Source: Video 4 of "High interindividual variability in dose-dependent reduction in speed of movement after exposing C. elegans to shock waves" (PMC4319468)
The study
The authors expose C. elegans in liquid in 96-well plates to pulses from a therapeutic shock wave device, as a model of blast-related mild traumatic brain injury, then move the worms to agar and measure locomotion by video tracking.

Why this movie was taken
It is the control sample, given zero shock waves, for comparison with exposed samples. The worms are wild-type (N2) synchronized young adults, about 900-1000 µm long, probably raised in liquid culture (not stated for this movie). They were transferred from liquid by filter membrane to an NGM agar plate seeded with OP50 E. coli. It is a single greyscale view through a dissecting microscope, with no fluorescent marker or stain mentioned. Original recordings were one minute long at 15 frames per second, with a field of about 10.7 by 8.0 mm; if this 720-pixel-wide copy is uncropped, one pixel is about 15 µm. No clock or scale bar is visible in the supplied frames, many frames are repeats, and playback speed is not stated.

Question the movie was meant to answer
How do worms that received no shock waves behave on the agar plate after transfer, and does each worm change position during the recording?

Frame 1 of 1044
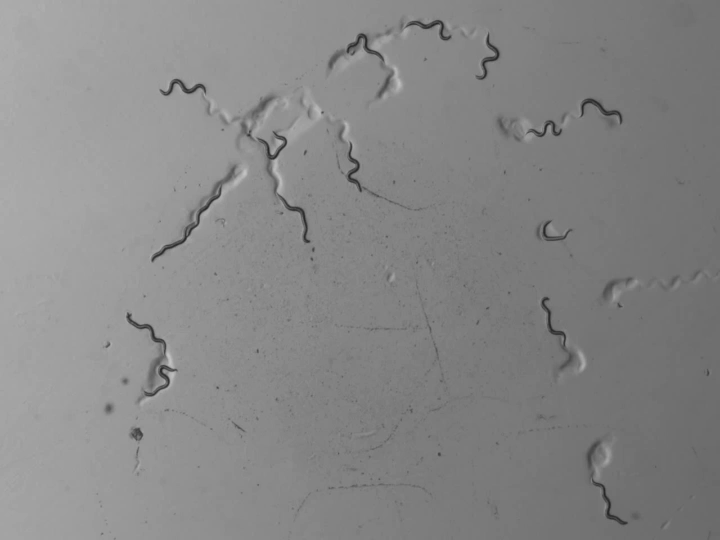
Each worm here is a young adult hermaphrodite of *C. elegans*, most likely, crawling by waves of dorsal and ventral bending. In other work, cholinergic motor neurons excite body-wall muscle on one side while GABAergic neurons relax the opposite side. Stretch feedback carries the bend along the body, and command interneurons select forward or backward travel. On agar, a thin water film presses the worm down, so it grips its own groove and pushes against it. Shock waves could impair neurons, muscle or general arousal, and all would reduce crawling; these unexposed animals provide the baseline, including any effect of handling and transfer.

Roughly fifteen worms are in view, and most hold several alternating bends, the posture of crawling rather than the broad C-shaped bends of swimming. Wavy grooves run from irregular, probably wet patches to many tails, so these worms have apparently already crawled away from where they were set down. Some share a groove, as in the long straight track at left, perhaps because a ready-made furrow guides the follower. One worm at right is hooked into a C with almost no track; it could be turning, pausing or slow to recover. A single frame cannot show which worms are moving now.

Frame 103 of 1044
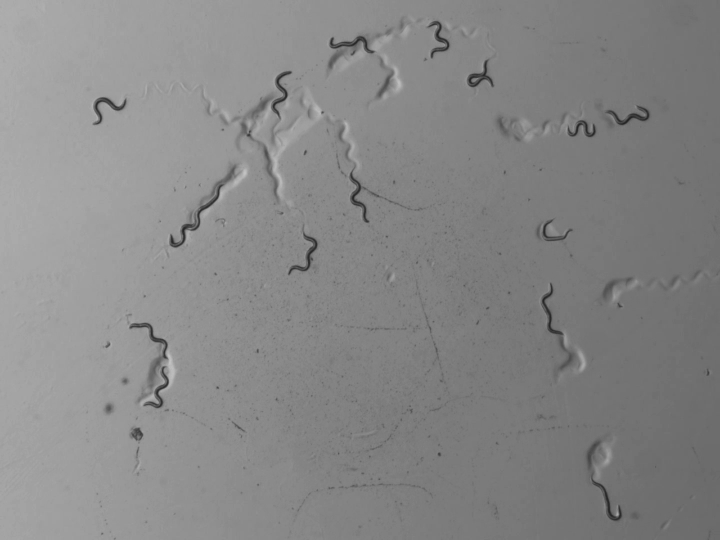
Forward crawling is running in many of these worms, while others reverse or turn, so the untreated animals are using several parts of the normal locomotor repertoire. The worm at upper left moves about a body length and leaves a fresh wavy groove, a sign that its bends pass backward and grip the agar. The right-hand pair also advances, as does the central worm.

The leader on the long straight track backs up toward its neighbour, leaving empty groove beyond the end that had been leading. Backward command interneurons such as AVA probably took over from the forward circuit, perhaps after contact or at the edge of the furrow. The worm folded in the wet patch opens out and crawls away, so its fold was a passing posture. The upper-right worm curls into a closed loop, probably an omega turn that reorients it.

The C-shaped worm has not visibly moved, which makes a turn in progress less likely; it may be quiescent or unhealthy. The lowest right-hand worm bends one end without leaving its spot.

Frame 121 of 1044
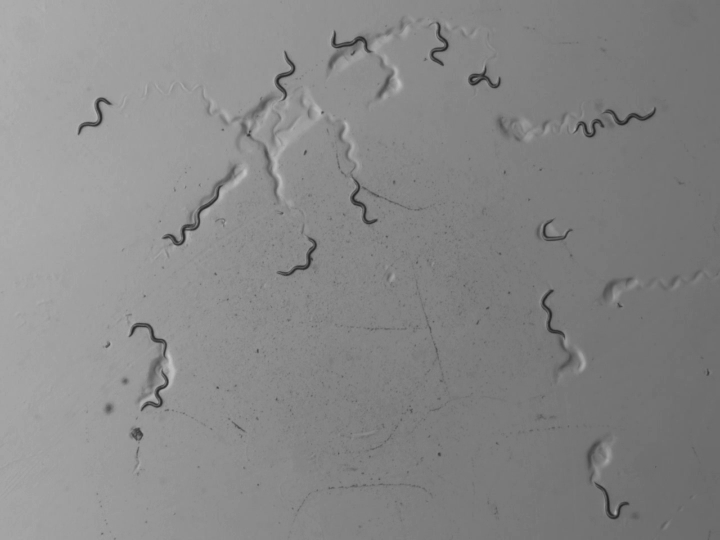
Forward crawling continues in most worms, with each body following the path set by its leading end. The upper-left animal gains roughly a quarter of a body length and its trailing end slides through the bends already laid down. This fits a bending wave passed backward by stretch feedback.

The upper-right worm threads itself through its loop: one end is drawn in from the old track while the other lengthens outward. That supports a deep omega-like turn, in which strong contraction on one side, usually ventral, redirects the head.

The leader on the long track pushes its outer end beside the empty groove, so its reversal has probably ended and it is trying a new heading. The lowest right-hand worm now slides toward its hooked end, so the earlier bending was probably head steering before departure. The worm above it slips slightly back toward its wet patch, perhaps a short reversal. The C-shaped worm remains still.

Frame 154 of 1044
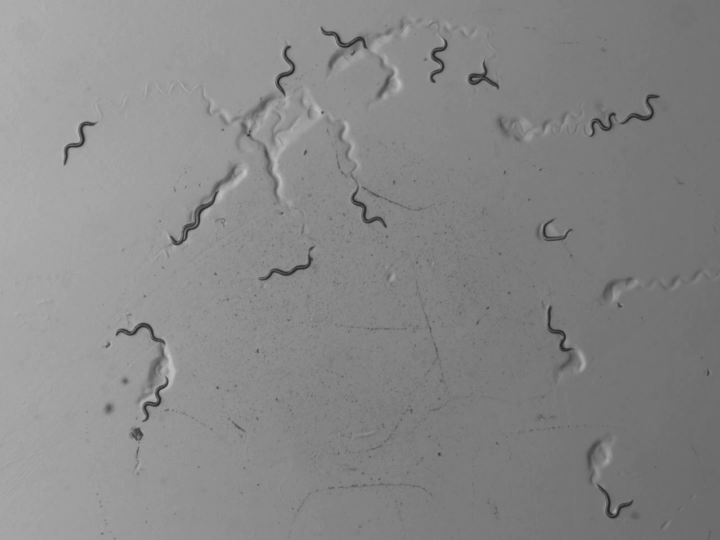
Forward crawling carries on in most worms, but reversal now shows up in several animals as a normal part of the untreated repertoire. The upper-left worm crawls nearly half a body length and curves onto a new heading. Its anterior bends probably set this course, and the rest of the body follows. The lower-left pair separates, one worm moving outward and the other along the opposite direction.

The worm above the wet patch advances, then slides back and leaves a short empty groove ahead, so the switch from forward to backward drive is visible here. The worm below the C-shaped one backs toward its patch by about a fifth of a body length or more, so its earlier slip was a sustained reversal.

The leader on the long track sweeps its outer end sideways, then draws it back beside its neighbour. That corrects my earlier reading that its reversal had ended. The neighbour's body may be blocking further retreat.

The looped worm first feeds a little more of its tail into the coil, then slips back so that the tail lengthens again. Forward drive has not yet carried it through, making this a slow or stalled omega-like turn. The C-shaped worm stays still.

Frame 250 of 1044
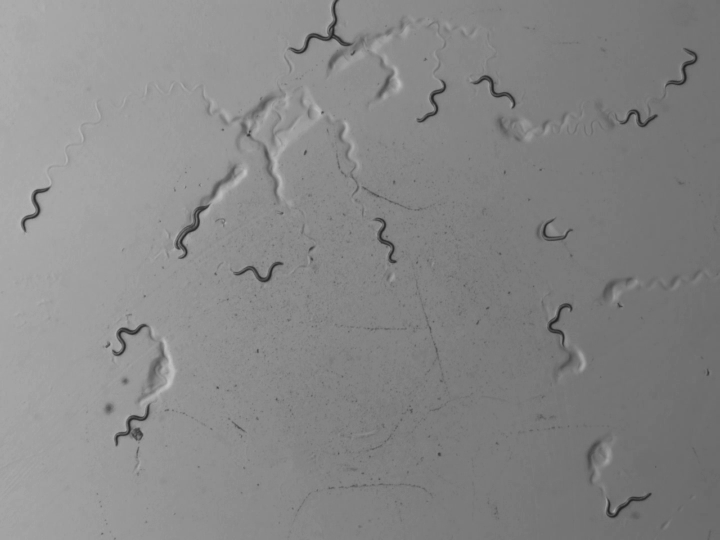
The looped worm at upper right completes its reorientation: the coil opens, the body resumes shallow alternating bends, and it advances on a new heading before slipping slightly back. My earlier "stalled" option is therefore ruled out, and an omega-like turn fits better. In other work, such turns relax as the one-sided contraction gives way to the alternating rhythm.

The upper-left worm keeps a steady forward run of about a body length, and the right-hand pair separates as the leader outpaces its follower. The lowest right-hand worm threads its trailing body through a sharp bend that stays fixed on the agar, so the leading end still sets the path.

The mid-field worm advances, then slides back, a probable forward-to-backward command switch. The former reverser below the C-shaped worm hooks its far end onto a new heading. Near the top, two worms meet and overlap, and one then reaches the field edge; touch may have steered it. On the long track, the paired worms splay their ends but stay together. The C-shaped worm remains still.

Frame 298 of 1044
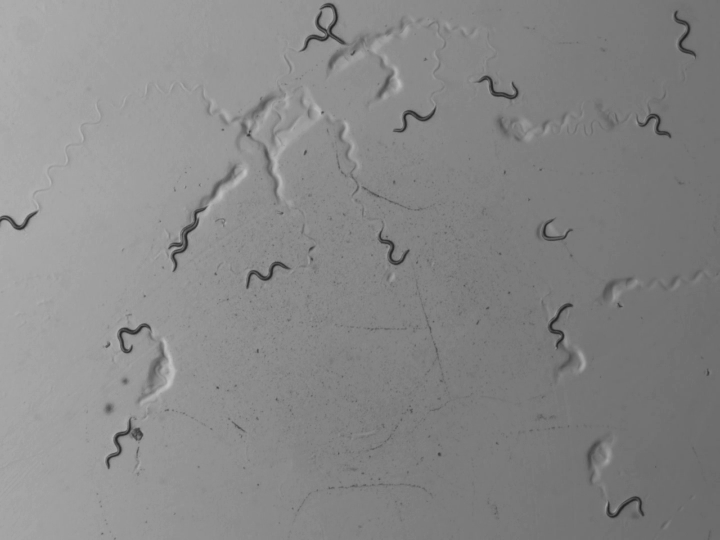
Many of these worms are now steering: the leading end bends to a new heading and, where the worm advances, the body follows. This probably reflects head and neck motor neurons biasing the forward wave. The upper-left worm curves as it crawls to the field edge, and the worm below the top pair swings aside over more than a third of a body length. At right, the leader advances more than half a body length while its follower veers off the shared path, so a ready-made groove does not compel following.

The worm to the right of the long track backs up slightly, leaving an empty groove, then bends its front end and sets off at an angle. This reversal-then-reorientation is a known way of changing course. At the top edge, the two overlapping worms almost enclose a ring: one curls its front over at the edge, while the other swings its front across its neighbour's body and slides it up the opposite side. Each is probably steering around the other, and neither visibly backs away. The worm below the C-shaped one folds tightly, then reopens almost in place.

On the long track, one worm slides out past its partner's splayed end. The C-shaped worm remains still, an exception even among unexposed animals.

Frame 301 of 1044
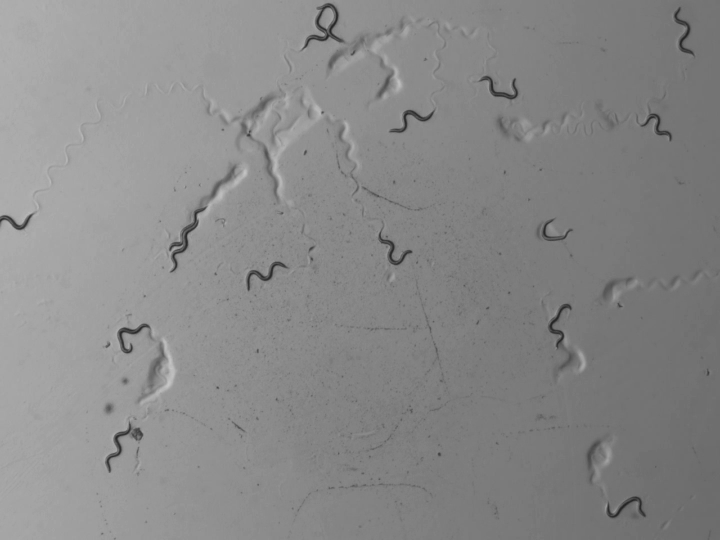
Forward crawling continues by small steps, with no new reversal or completed turn in this very short interval. The worm below the top pair, the lower-left worm and the right-hand leader each slip ahead by less than a tenth of a body length. Their front ends extend while their tails are drawn in along nearly the same curves, so the bending wave is still being turned into travel along the body's own path. The right-hand follower keeps to its separate heading, and the worm right of the long track goes on advancing after its reversal, which supports reversal followed by reorientation.

The mid-field worm and the lowest right-hand worm mainly shift one end, probably steering. The ring at the top edge closes as the fronts of its two worms come together. Neither draws back in this moment, but the interval is too short to say whether touch changes their course. The C-shaped worm again shows no movement, but so brief a window adds little to the case that it is inactive.

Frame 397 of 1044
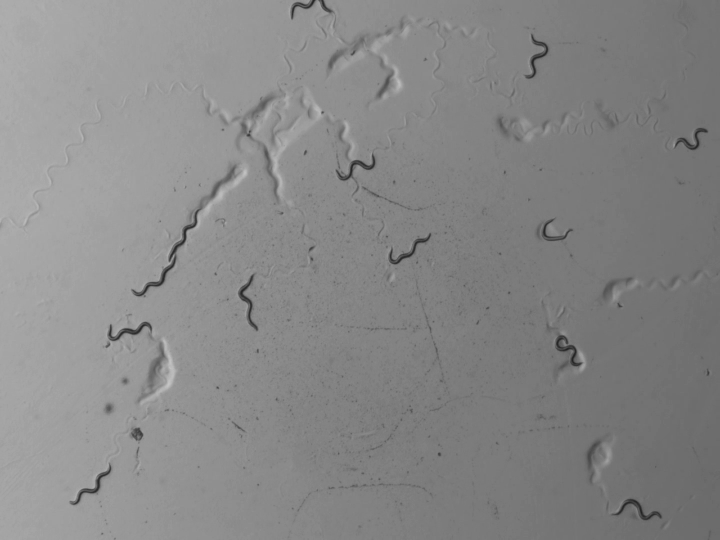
Forward runs and reorientations carry these untreated worms well apart, some out of view. The upper-left worm and the right-hand leader leave the field, the lower-left worm travels most of a body length along a fresh groove, and the worm from below the top pair runs about a body length toward the central patches. The previously looped upper-right worm also makes a sustained run, so its deep bend gave way to ordinary crawling.

On the long track, one worm slides out until the pair touches only end to end, so overlap was not holding it. The worm near the lower-left patch curls tighter, then opens with its rear almost in place: head steering rather than travel. The mid-field worm draws in its tail and sets a new heading. Below the C-shaped worm, the animal slides back to its patch by roughly two-fifths of a body length, then curls its head toward its own side. This is a reversal followed by a deep head bend, possibly the start of an omega-like turn.

At the top edge, the ring opens as its two worms crawl out past each other. Each draws its tail from its own groove while their fronts slide across one another, so forward drive persists in both through the contact. The C-shaped worm stays still.

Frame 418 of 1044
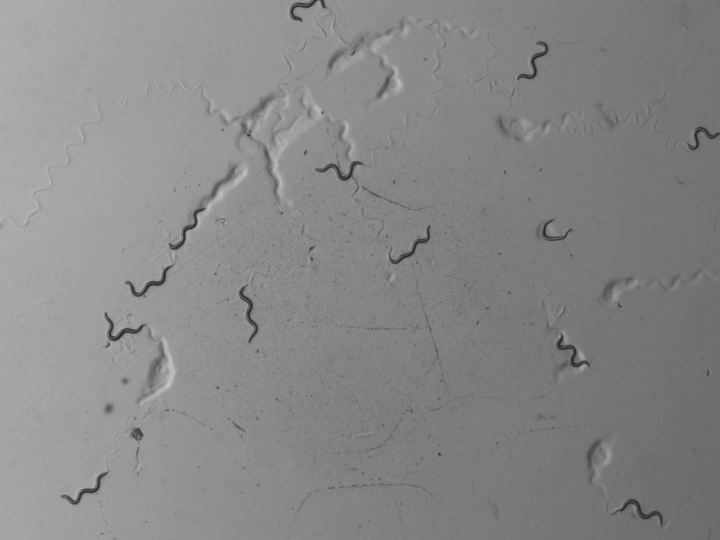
Contact between the long-track pair breaks as each worm goes its own way. The outer one slips forward and hooks its leading end, while its partner withdraws slightly up the furrow and curls the end it has freed. That retreat could be a short touch-evoked reversal. In other work, nose contact recruits backward command interneurons, but this movie cannot show whether touch caused it.

Forward waves continue elsewhere. The worm right of the track gains about a sixth of a body length and the lower-left worm about a tenth. The worm under the central wet patches stretches its front end onto untouched agar while its rear slides out of the old bends.

Below the C-shaped worm, the coiled animal touches its own side with its head, then draws the head back out the way it went in. It reopens in place, facing the same way as before the coil. One-sided contraction has therefore relaxed before the head could slide past the body to a new heading, so this is better read as an aborted turn than an omega-like one. The worm near the lower-left patch lifts its outer end, probably head steering. The C-shaped worm remains still.

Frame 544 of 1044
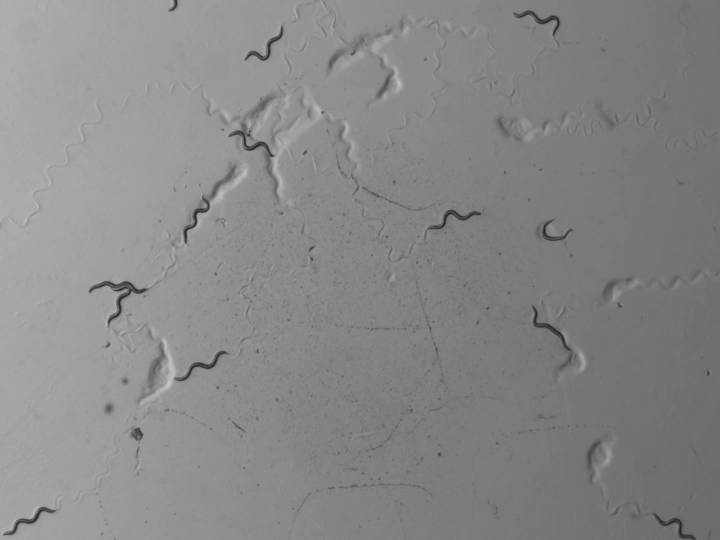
Nearly all the untreated worms are now in sustained forward runs, and deep bends are resolving into new headings. The worm near the lower-left patch folds its outer end over and back, then extends toward the outer long-track worm. It leaves its old spot, meets that neighbour's side and slides its front along it. My earlier head-steering reading was thus the start of a turn and a run. Neither worm visibly reverses, so body contact does not always trigger retreat, perhaps because gentle side touch drives it less strongly than nose touch. The former track partner withdraws slightly, curls one end and then stays.

Below the C-shaped worm, the unwound animal stretches out and moves a third to a half of a body length from its patch, along the heading it held before coiling. Its coil therefore changed little, which fits an aborted turn. The upper-right worm hooks its leading end sharply and its body follows.

The worm right of the track curves to the lower-left wet patch, another crosses into the central patches, and the lower-left worm gains about a body length. The C-shaped worm stays still.

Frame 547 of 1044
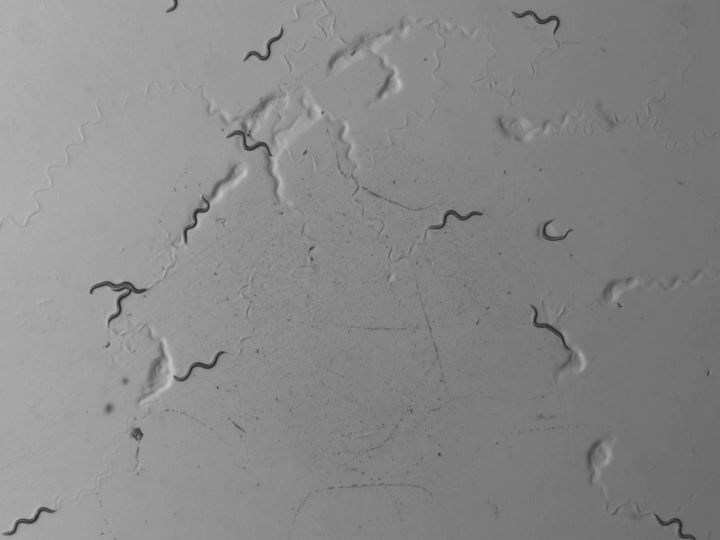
Forward crawling continues by tiny steps, with no new reversal, turn or separation in this very brief interval. The worm crossing the central wet patches shows it best: its front end extends slightly while its rear is drawn out of the groove behind, with the same bends in between. That fits bending waves still being turned into travel along the body's path. The mid-field, upper-right and lower right-hand worms shift in the same way, by only a few percent of a body length.

The worm touching the outer long-track animal stays pressed along its side, and neither withdraws. The outer worm only dips its free end a little, perhaps head steering. Continued contact without retreat agrees with the earlier reading that side touch need not trigger reversal, but the time is too short to add much support. The former track partner and the C-shaped worm show no clear movement, and this interval cannot separate a pause from lasting inactivity.

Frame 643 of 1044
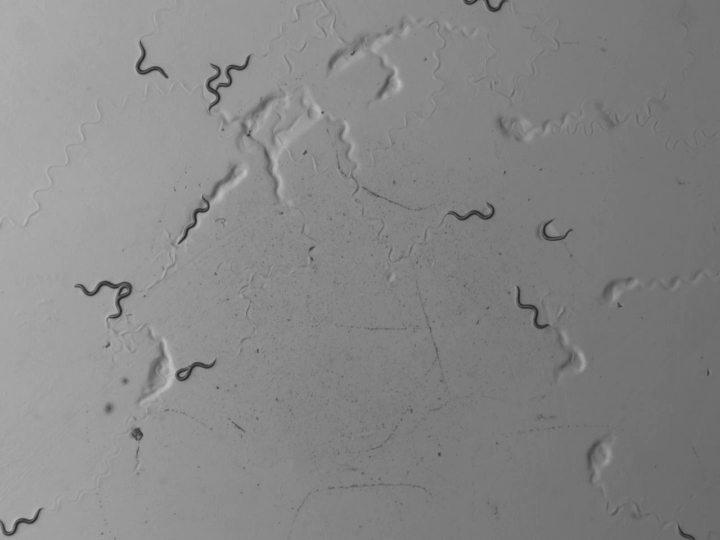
One worm now strings together forward run, reversal and deep turn, the sequence known elsewhere as a pirouette. The worm at the lower-left wet patch first crawls into the patch, then backs out along its path by roughly half a body length, and finally curls its end against its own body. Command drive probably switched from forward to backward before strong one-sided contraction, usually ventral, began an omega-like turn. The patch's wet edge may have prompted it, but a spontaneous reversal is possible.

The worm in the central patches leaves by a fresh turn and meets the top worm. They end up side by side without visible retreat. Another worm enters from the top edge, crawls over a body length and bends sharply. The mid-field worm and the one below the C-shaped animal gain ground, while the upper-right worm starts leaving view.

The outer long-track worm slides past its neighbour, but overlap hides which body closes the small loop between them. The former partner shifts only slightly, and the C-shaped worm stays still.

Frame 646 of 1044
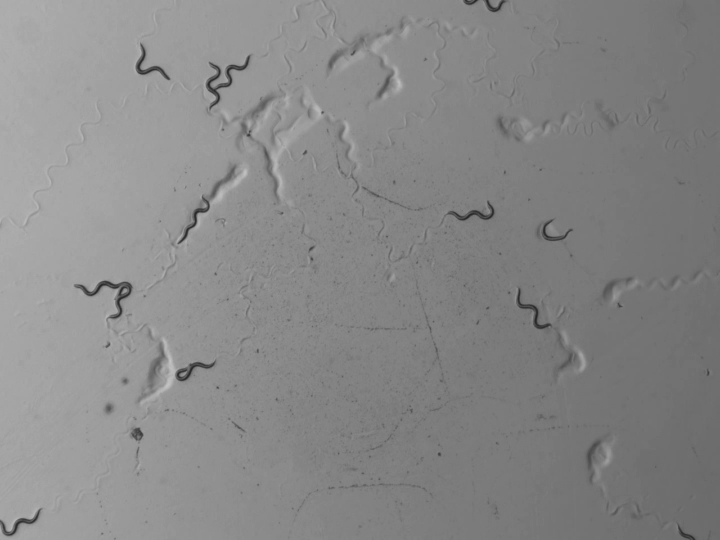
Forward crawling continues by only a few percent of a body length, with no completed turn, separation or clear new run in this very brief interval. The worm that entered from the top edge shows it best: its front end extends slightly onto untouched agar while its rear is drawn in by a similar amount, and the sharp bend between stays nearly fixed. So its bend is now a corner the body is threading through, a change of heading within a forward run and not a halt.

The worm below the C-shaped one slips slightly back toward its wet patch, perhaps the start of a reversal, though the shift is too small to be sure. The mid-field worm mainly lifts its hooked end, probably head steering. The animal curled at the lower-left patch keeps its tight bend, so its omega-like turn is neither confirmed nor ruled out. The touching pairs stay in contact, and the C-shaped worm shows no movement.

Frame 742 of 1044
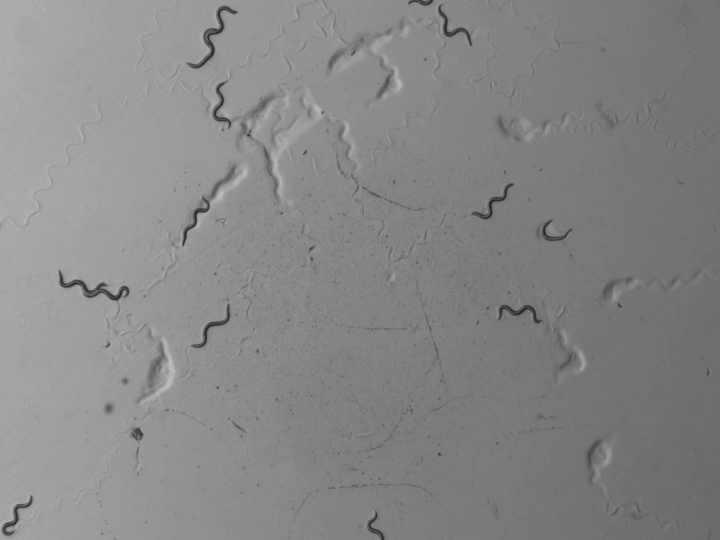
Three animals work through deep turns, and two of them come out on new headings. The worm by the lower-left patch finishes the pirouette it began with its reversal. Its hooked head crosses its own body and emerges on the far side while the rest is drawn through, then the loop opens into shallow alternating bends and it runs clear of the patch. The worm in the lower-left corner makes a similar turn: after a slight slip back, its head folds onto its body, crosses it and leaves in nearly the opposite direction, with only the tail still hooked in the loop. In other work, such coils add a pulse of head curvature to the ordinary body wave [PMC5030097]; the head leading each turn fits that.

The worm beside the outer long-track animal turns its head back over its own body, feeds itself through the small loop and slides along its neighbour, so the loop was probably its own. The touching pair near the top slides apart: one heads for the central patches, the other for the top edge with the newcomer alongside, so touch still forces no retreat.

The worm below the C-shaped one carries its slip on into a short reversal of about an eighth of a body length, then runs forward away from its patch. The mid-field worm runs on a new heading, and others enter from the top and bottom edges. The former track partner barely shifts, and the C-shaped worm stays still.

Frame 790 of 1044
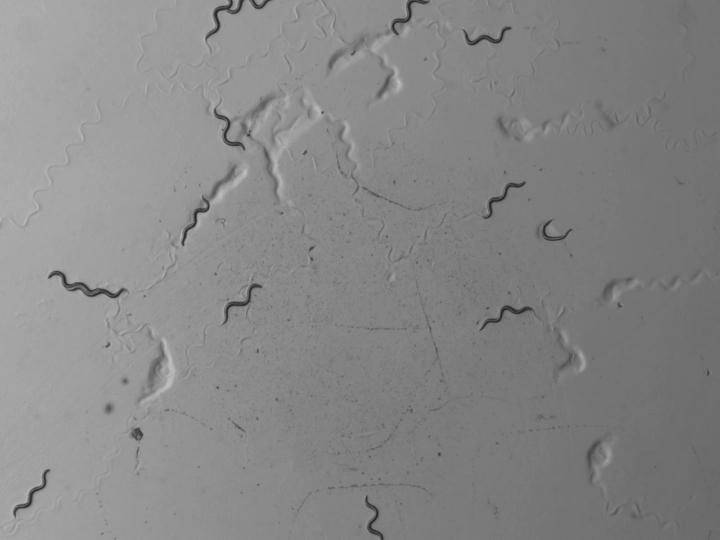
Forward drive dominates this interval, and the worm in the lower-left corner finishes a turn. Its hooked end straightens as the opposite end pushes outward, leaving a short curved groove behind, so the hook was the tail passing through a corner the head had already set.

The worm that completed the pirouette keeps running, gaining over half a body length with alternating bends, so its forward circuit has stayed in control. The central-patch worm crawls along the wet edge, and the mid-field worm and the one below the C-shaped animal make smaller gains. At the top, one worm crawls in toward a wet patch, its neighbour veers away, and the touching animals slide toward the edge.

The outer long-track worm and its companion now lie nested, their bends nearly in register, as the small hook between them opens. Mechanical contact or a shared water film probably aligns them; in other work, crowded swimming worms synchronise by contact. The former track partner and the C-shaped worm do not move.

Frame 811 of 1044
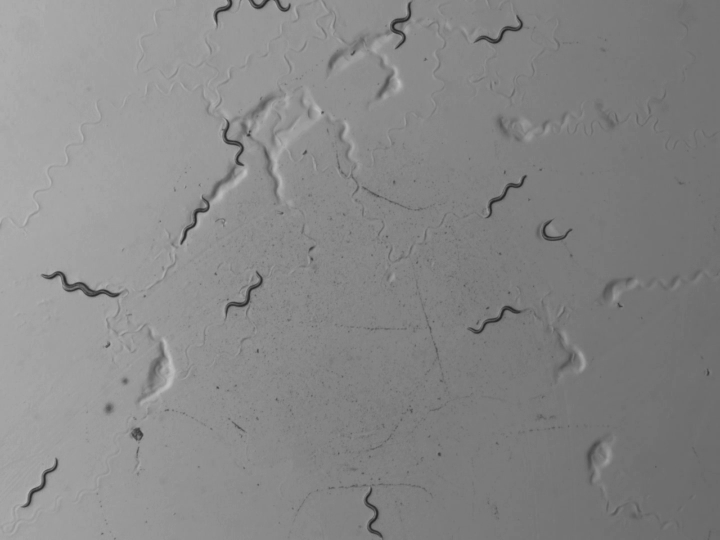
Forward drive keeps control across most of the field, with small, steady gains and no clear reversal or omega-like turn. The lower-left worm and the one below the C-shaped animal each advance about a fifth of a body length. Their tails are drawn in as far as their front ends extend, so bending waves are being converted to travel with little visible slip. The worm beside the central patches leaves their edge and reaches the wet head of the long furrow.

Steering is laid over this propulsion: the post-pirouette worm swings its front end upward and hooks it while inching ahead, and the worm at upper right lifts its leading end as it advances, probably through biased neck-muscle contraction.

The nested pair slips slightly outward with its shared bends preserved. This fits mechanical alignment, but overlap hides whether both bodies propel themselves. Of the touching top-edge animals, one largely slides out of view. The former track partner barely shifts and the C-shaped worm stays still, so movement is not universal even without shock waves.

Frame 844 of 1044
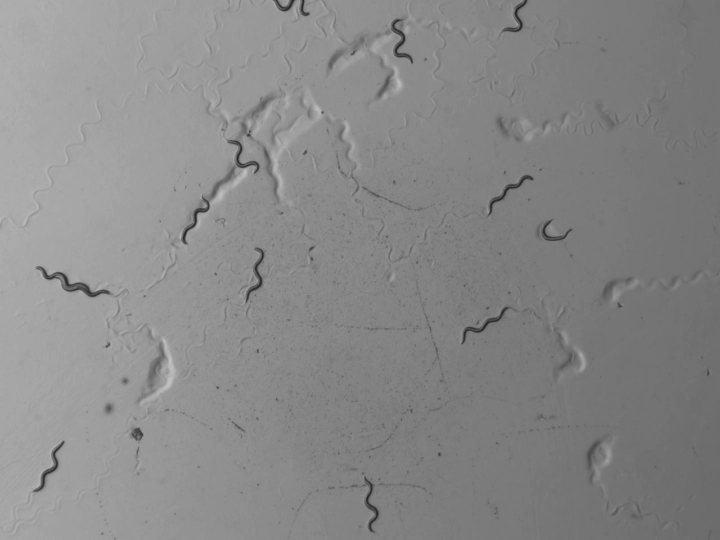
Forward drive still controls the field, with no clear reversal or omega-like turn, but several worms now use it to take new headings. The worm at the wet head of the long furrow first extends down toward it, then swings its front end aside and hooks it onto fresh agar as its tail is drawn out of the old bends. It declines the ready-made path, further evidence that a furrow does not compel following; biased neck-muscle contraction probably sets the exit. The post-pirouette worm likewise turns its earlier upward head swing into travel of roughly a third of a body length, so that swing was steering ahead of a run.

The lower-left worm gains a similar distance, and the one at upper right bends toward the top edge and partly leaves view. The nested pair slides outward, vacating groove behind while keeping its bends nearly in register, so the two bodies apparently travel together, though whether both propel is hidden. The former track partner shifts only slightly, and the C-shaped worm stays still.

